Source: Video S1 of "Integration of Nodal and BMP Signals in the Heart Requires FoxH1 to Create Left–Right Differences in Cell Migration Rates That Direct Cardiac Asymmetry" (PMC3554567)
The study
The authors film heart muscle precursor cells in living zebrafish embryos, track individual cells, and test how Nodal and Bmp signalling affect their movement and the left-right asymmetry of the heart.

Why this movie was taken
It is the wild-type reference for movies of embryos with altered signalling. The embryo carries a myl7:eGFP transgene (printed as myl17 in the caption), so myocardial cells are green; other tissues are not labelled. The green cell group at the start is the cardiac cone. The view is dorsal, in a single panel; labels in the first frame put anterior at the top, posterior at the bottom, the embryo's left on the left and its right on the right. The embryo was anaesthetised with tricaine, mounted in agarose and imaged by confocal microscopy at 29 °C. Filming begins at 19-20 hours post-fertilization; recordings in the study averaged 4.5 h. The file has 105 frames; the frame interval is not given, and no clock or scale bar is visible in the frames supplied.

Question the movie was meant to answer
How do myocardial cells in different parts of the cardiac cone move, and how do the shape and position of the whole group change over time?

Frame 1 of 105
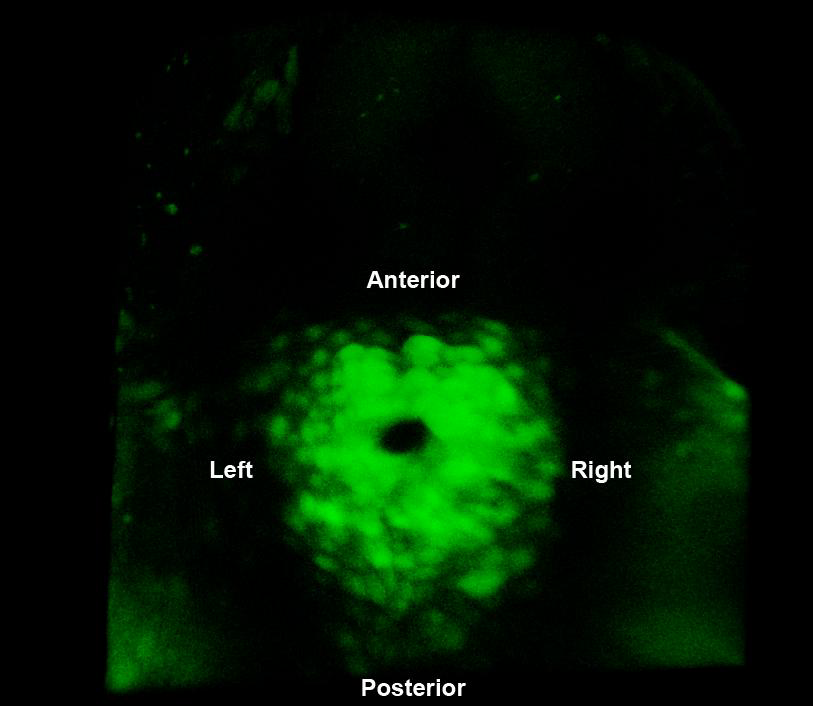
The zebrafish heart is at the cardiac cone stage: the left and right fields of myocardial precursors have already met and fused at the midline into a closed disc around a small central opening, the future lumen. The myl7:eGFP reporter marks cells that have switched on a cardiac myosin light chain gene, so only differentiating myocardium is visible. The endocardial precursors known to lie in and beneath this opening are unlabelled.

From other work, the inner cells are mainly ventricular precursors and the peripheral ones mainly atrial. This fits the strong, merged signal around the lumen and the dimmer, individually resolved cells at the rim and posterior edge, which have probably begun expressing myl7 later, though depth and crowding also affect brightness.

The cone normally turns into a tube by tilting and rotating while its cells migrate anteriorly and leftward, called cardiac jogging. Nodal, active in the left lateral plate mesoderm, biases this movement, and Bmp signalling also contributes. The wild-type movie asks whether cells in different sectors move differently enough to reshape and displace the whole group.

For now the cone is still broad, roughly round and close to the midline, without a clear leftward extension, so jogging has not visibly begun. One frame cannot show whether its cells are already moving.

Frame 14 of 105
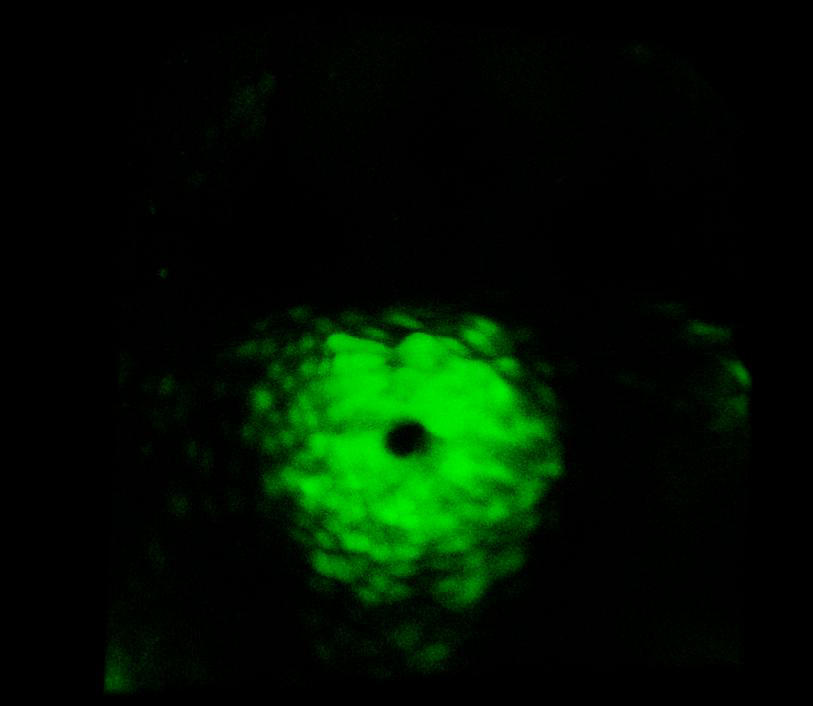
The cone's cells are already moving, and unequally: the left sector leads, so this is probably the start of jogging. The clearest example is a bright left-rim cell that shifts steadily anteriorly and leftward. Neighbouring rim cells spread outward with it, while the right edge barely moves. Posterior cells also move, mainly leftward and about two-thirds as far as the left rim, whereas the anterior rim shifts only slightly. Left cells going anterior and posterior cells going left already give the cone a small net clockwise turn seen dorsally, about 4° averaged over the cells that can be followed, although the right side shows almost no matching posterior movement. The lumen also stays nearly in place, so cells are rearranging rather than the whole embryo drifting.

The opening changes from a slanted oval to a rounder hole, probably as the surrounding myocardium reorganises, although tilting could also alter its outline. Gaps between posterior cells fill in as the surrounding background fades, which suggests eGFP accumulation or tighter packing, though display scaling may contribute. Nodal on the left could explain the bias, but this movie alone cannot test that.

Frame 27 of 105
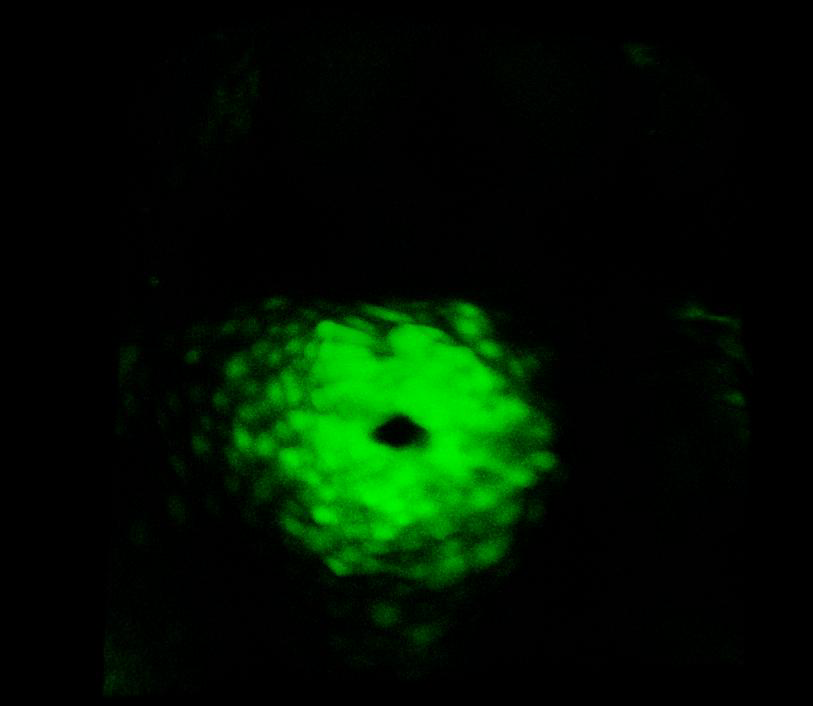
The cone is now changing shape as well as shifting, because its cells advance at different rates. Left-rim cells still travel anteriorly and leftward, and posterior-left cells now keep pace with them on the same diagonal, the outlying dim cells to the left and rear going fastest. The anterior margin advances less, so the tissue shortens anteroposteriorly while its left flank spreads into individually visible cells. The right edge moves little.

The lumen, shifting slightly the same way, stretches from a round hole into a left-right oval, mainly through its left corner. This suggests that the myocardium around it is being drawn leftward along with the rim, although tilting could give the same outline.

The cone keeps turning clockwise by a few degrees, but the left and rear sectors do nearly all of it: relative to the lumen, anterior cells do not move right and right-hand cells do not move posteriorly. So the turn arises from unequal migration rather than from a disc spinning rigidly, which is how other zebrafish work explains cone rotation (PMC12539208). Labelled cells far to the right also drift anteriorly and leftward, so part of the overall shift may be embryo movement, but not the differences between sectors.

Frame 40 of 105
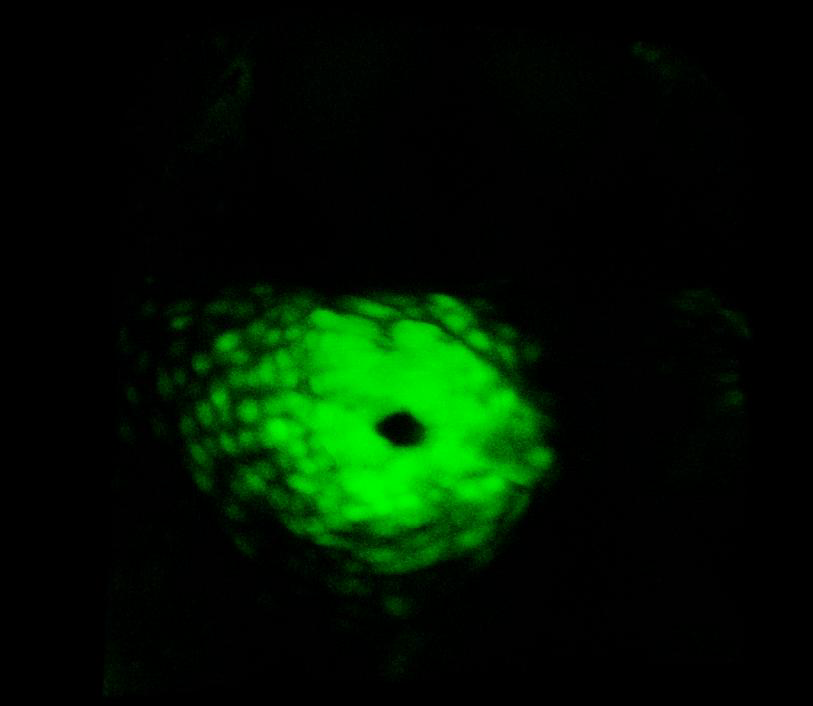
The left flank is fanning out into a broad sheet while the centre of the cone stays anchored, so the group becomes more lopsided. Left-rim cells keep moving anteriorly and leftward, several times farther than core cells along the anterior margin, and the dim outlying cells beyond them go farther still. The right edge and the lumen hardly move. This gradient suggests that peripheral, probably atrial, precursors are migrating around a slower, cohesive core, though a tilting cone could also separate them in projection.

Posterior-left cells sweep along the flank as fast as the left rim, and the posterior corner they formed smooths into a curved edge of elongated cells. The dim trailing cells move the same way, closing on the cone. More faint cells become visible at the far left, probably through new or rising myl7 expression, or by entering the imaged depth.

The lumen becomes rounder again as its left corner retracts, so my suggestion that it was being drawn leftward is weakened. The net clockwise turn is now stronger, about 7° over this interval, and still carried by the left and rear. Anterior-right rim cells shift slightly anteriorly and leftward, against a rigid spin. Both sides moving toward the anterior midline would fit convergence on the seam between left and right primordia, reported to be faster on the left (PMC9492702).

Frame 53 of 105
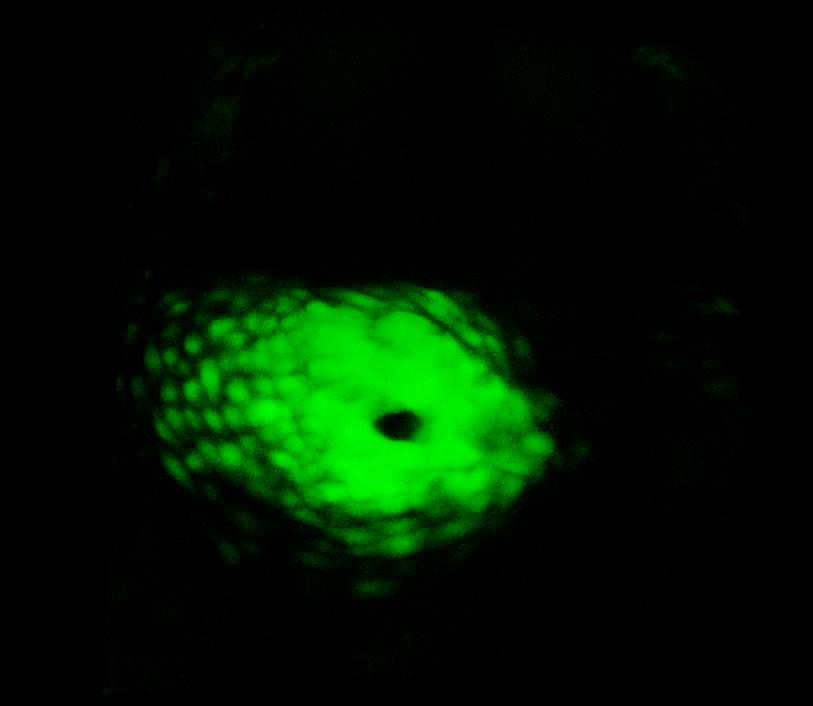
The left flank keeps advancing as a coherent sheet. Individually visible cells still travel anteriorly and leftward, but largely keep their neighbours and form regular rows, which argues for collective migration over scattering of independent cells. Posterior-left cells now move farther than the left-rim cells, and a dim trailing cell behind the cone follows the same diagonal. Elongated cells at the flank's posterior edge probably reflect stretch or alignment along this path.

The lumen and anterior margin barely shift, so the group becomes a left-extended teardrop with a bright core around the opening. The cell at the right tip now also moves anteriorly, opposite to the posterior movement of a rigid spin, while the posterior-right margin draws in. The cone still turns clockwise by a few degrees, because its left and rear outpace the rest.

The lumen narrows slightly and its right side becomes hazy, and a dim notch is visible in the myocardium just inside the right tip. Labelled tissue may be starting to slide across the opening from the right, above it as the cone tilts or beneath it as a floor forms, although a focus change could add haze. A faint cell beyond the right tip may be newly expressing myl7 or entering the imaged depth.

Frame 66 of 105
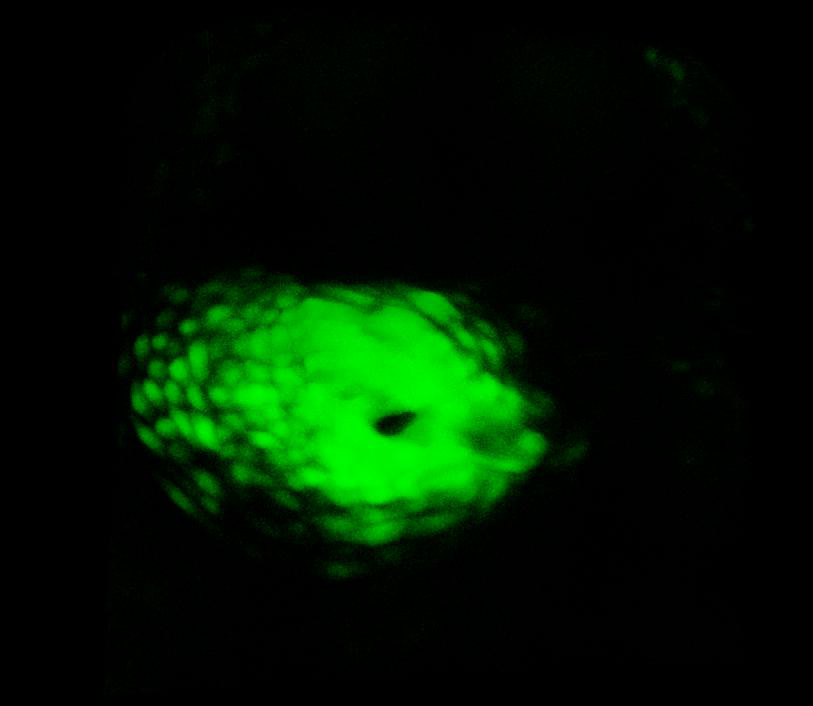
The posterior-left cells have become the fastest movers, so the cone's rear is catching up with the flank that led earlier. Two dim trailing cells sweep steadily anteriorly and leftward, roughly twice as far as typical left-flank cells, and end close behind the flank. They brighten on the way, the inner one most, from rising myl7 expression or from entering the imaged depth. The outer one stretches along its path, suggesting directed migration or pulling by neighbours, and the lone cell behind the cone also shifts left and forward.

Rim cells advance less but keep their neighbours, supporting collective movement. The posterior-to-left-to-anterior arc turns the cone clockwise by about 4°, yet the anterior-right margin and right tip still edge slightly left, so the turn remains one-sided.

The lumen narrows to a slanted slit, mainly because its right side is veiled while its left edge stays put, and the dim hollow beside the right tip sharpens above a bright band. Myocardium is probably tilting or folding over there, or sliding under the opening from the right, though a projected view cannot show depth.

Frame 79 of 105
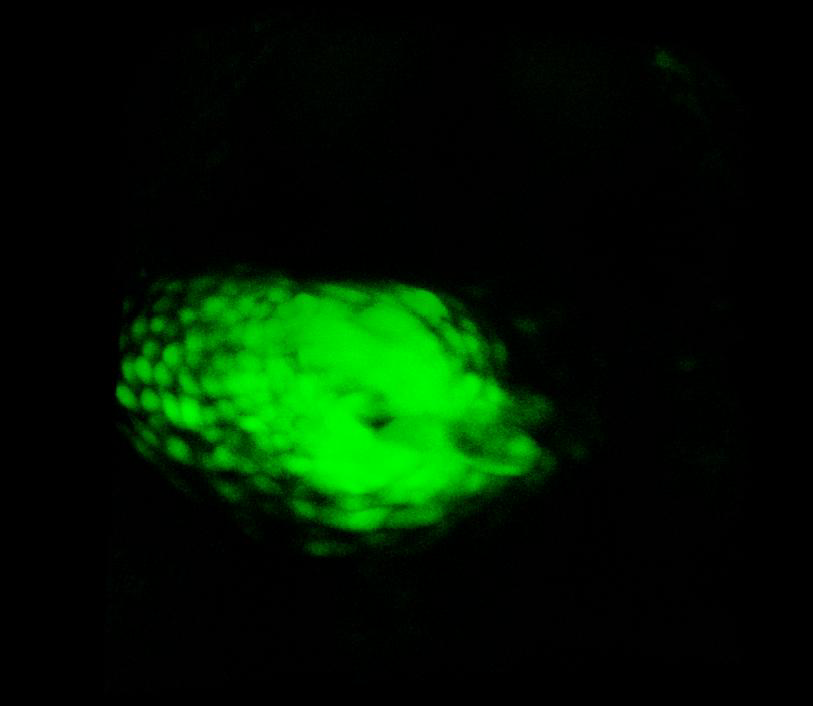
The whole cone is now shifting leftward, not just its left flank, while its rear keeps closing in. The posterior-left flank cells still move fastest, anteriorly and leftward, and fit in against the rows ahead. The posterior margin and the lone cell behind it follow, whereas the anterior margin stays almost put, so the group shortens anteroposteriorly. Left-rim cells keep their neighbours, again fitting collective migration, and the foremost now reach the field's edge. The anterior-right rim and right tip also edge left; distant labelled cells on the right do not share this shift, arguing against simple embryo drift.

The lumen shrinks to a small, partly veiled slit. Its right edge closes in while its left edge hardly moves, so its apparent leftward shift is mostly covering from the right, by myocardium of intermediate brightness that now occupies the lumen's former right half. The hollow beside the right tip widens above its bright lip. Myocardium may be tilting over the opening or closing beneath it: other zebrafish studies describe ventral involution of the right primordium, which makes the tube's floor (PMC9492702), but depth is not visible here.

Of the trailing cells that brightened earlier, the inner one joins the flank and brightens further, which fits rising myl7 expression or a shallower position. The outermost ones flatten and dim along the flank's edge, more likely leaving the imaged depth.

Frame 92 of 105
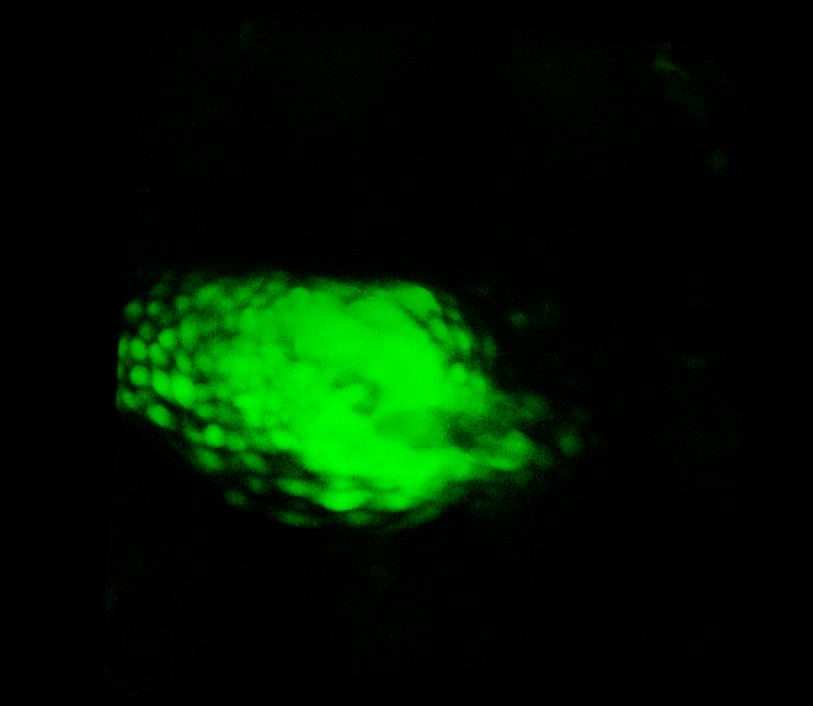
The opening at the cone's centre is closing from view while the core is carried slowly forward with the periphery. The lumen's last slit keeps closing from its right and fades to a faint hook, and a patch of intermediate brightness now lies where the opening used to be, joining the dimmer hollow that runs in from the right tip. Labelled myocardium has probably slid across the opening from the right, either tilting over it or folding beneath it, so much of the lumen's apparent shift is uneven covering.

Left-flank cells have turned to move more anteriorly than leftward, still keeping their rows. Posterior-left cells remain somewhat faster, and they and the lone rear cell follow the diagonal path. With the anterior margin nearly fixed, the group shortens further. The right tip and anterior-right rim edge slightly left and forward. The clockwise turn is smaller than before and still one-sided.

The leading left cells remain cut off by the field's edge, so the full leftward extent cannot be judged. A cell beyond the right tip brightens, through rising myl7 expression or a depth change.

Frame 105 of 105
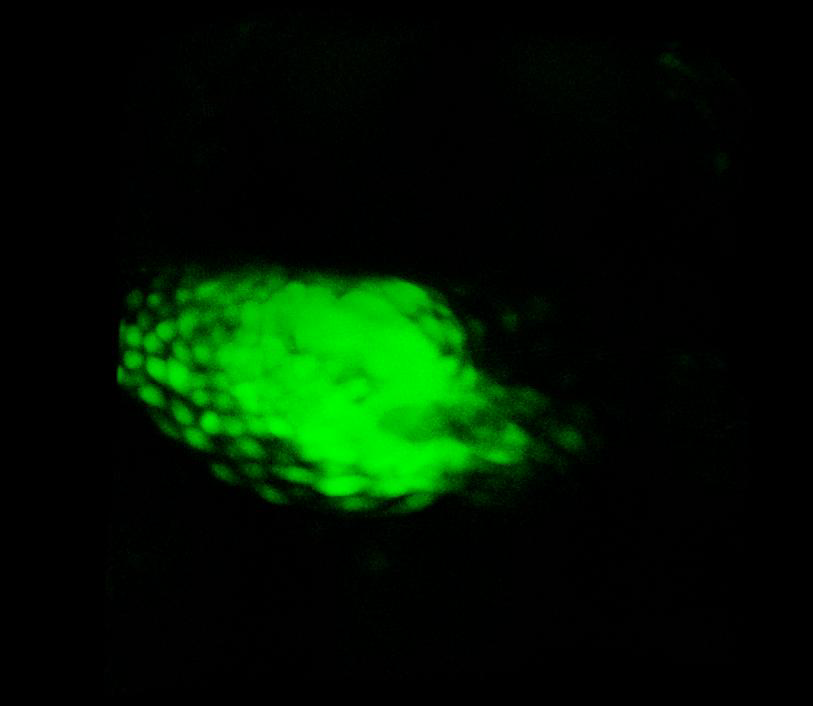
The cone is still jogging when the movie ends, but more slowly: if frames are evenly spaced, left-flank cells cover about two-thirds, and posterior-left cells about half, of their previous distance. The outermost posterior-left cells travel farthest, remain elongated along their diagonal path and close on the flank. Left-flank cells advance mainly anteriorly with their neighbours, so migration stays collective. The core lags and the anterior margin barely moves, so the group keeps shortening. The earlier lone rear cell has closed up against the posterior margin, and a fainter cell farther behind brightens slightly and moves forward.

The right tip and anterior-right rim keep drawing in anteriorly and leftward at about the same pace as before. Distant right-hand cells do not follow, so this is probably tissue movement. With left and right now moving more alike, the clockwise turn almost stops, at about 1° over this interval.

The lumen is a faint remnant beside a persistent hollow, consistent with tilting and right-sided folding. A broad, midline cone has become a left-extended teardrop, still short of a visible tube. Faster migration on the left, possibly promoted by Nodal, would explain this, but that needs the altered-signalling movies.

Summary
The myocardial precursors move as a connected sheet, and regional differences in speed turn a midline cone into a left-extended teardrop. Filming starts at 19-20 hpf; without a known frame interval, later times are frame numbers only. At frame 1 the cone is roughly round, with an open lumen. By frame 14 left-rim cells lead anteriorly and leftward, probably beginning cardiac jogging, and by frames 27-40 posterior-left cells keep pace. By frames 40-53 the left flank has fanned into rows that keep their neighbours, around a slower core, and posterior-left cells become the fastest and close up the rear until about frame 92. The anterior margin advances less than the rear, so the group shortens anteroposteriorly, most clearly after frame 53. The lumen is veiled from its right side (about frames 53-84) and almost lost by frame 105, probably as myocardium tilts over it or folds beneath it. Movement slows in the last interval. From other work, left-sided Nodal biases this migration and Bmp contributes; this movie tests neither. It ends before a tube is visible.

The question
Largely answered for the cells that can be followed. Cell movement depends on position: left-rim cells lead first, posterior-left cells match them by frame 27 and outpace them from frames 40 to 92, both mainly anteriorly and leftward. Anterior and right-hand cells move less, the latter slightly left or anteriorly. The group lengthens left-right, shortens anteroposteriorly and shifts leftward; frames 1, 53 and 105 show this best. The unequal movement gives a net clockwise turn in every interval, roughly 30° in all, greatest in frames 27-40 and nearly over by the end. It is one-sided, made by the left and rear outrunning the rest rather than by a rigid spin, and other work likewise attributes cone rotation to faster left-sided cells (PMC12539208, PMC9492702). In the study's spaw-morphant movie, the same tracking finds straight anterior movement without a clockwise turn, which supports Nodal as the source of the bias, though that is one embryo. The merged core hides individual cells, depth is not visible, and the field cuts off the leading cells from about frame 79, so true speeds, tilt and full displacement remain unresolved.

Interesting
1. A dim notch inside the right tip, visible by frames 33-40, becomes a hollow with a bright lip (frames 66-105), while a patch of intermediate brightness replaces the lumen from its right side. Right-sided myocardium may be folding under, perhaps closing the tube's floor, as described for the right primordium (PMC9492702). Fairly confident of the hollow and the right-sided veiling, less of folding; optical cross-sections and a membrane marker would test it.

2. Left-flank cells stay rounded in regular rows, whereas posterior-edge cells elongate along the margin (frames 53 and 105). Posterior cells may be under tension, pulled by the sheet, crawling actively, or polarised along the cone's circumference, as myocardial cells are at this stage (PMC9492702). The shape difference is clear, the cause a guess. Laser cuts measuring recoil, plus mosaic protrusion labelling, could separate these.

3. A faint cell appears beyond the right tip by frame 53, and others become more visible late (frames 79-105). They could be late-differentiating precursors adding to the heart; other work describes newly GFP-expressing cells joining both heart poles (PMC9492702). Low confidence, since they may simply enter the imaged depth. Photoconverting early eGFP-negative cells, using an additional photoconvertible label, and full-depth imaging would show whether they switch on myl7 and join the heart.

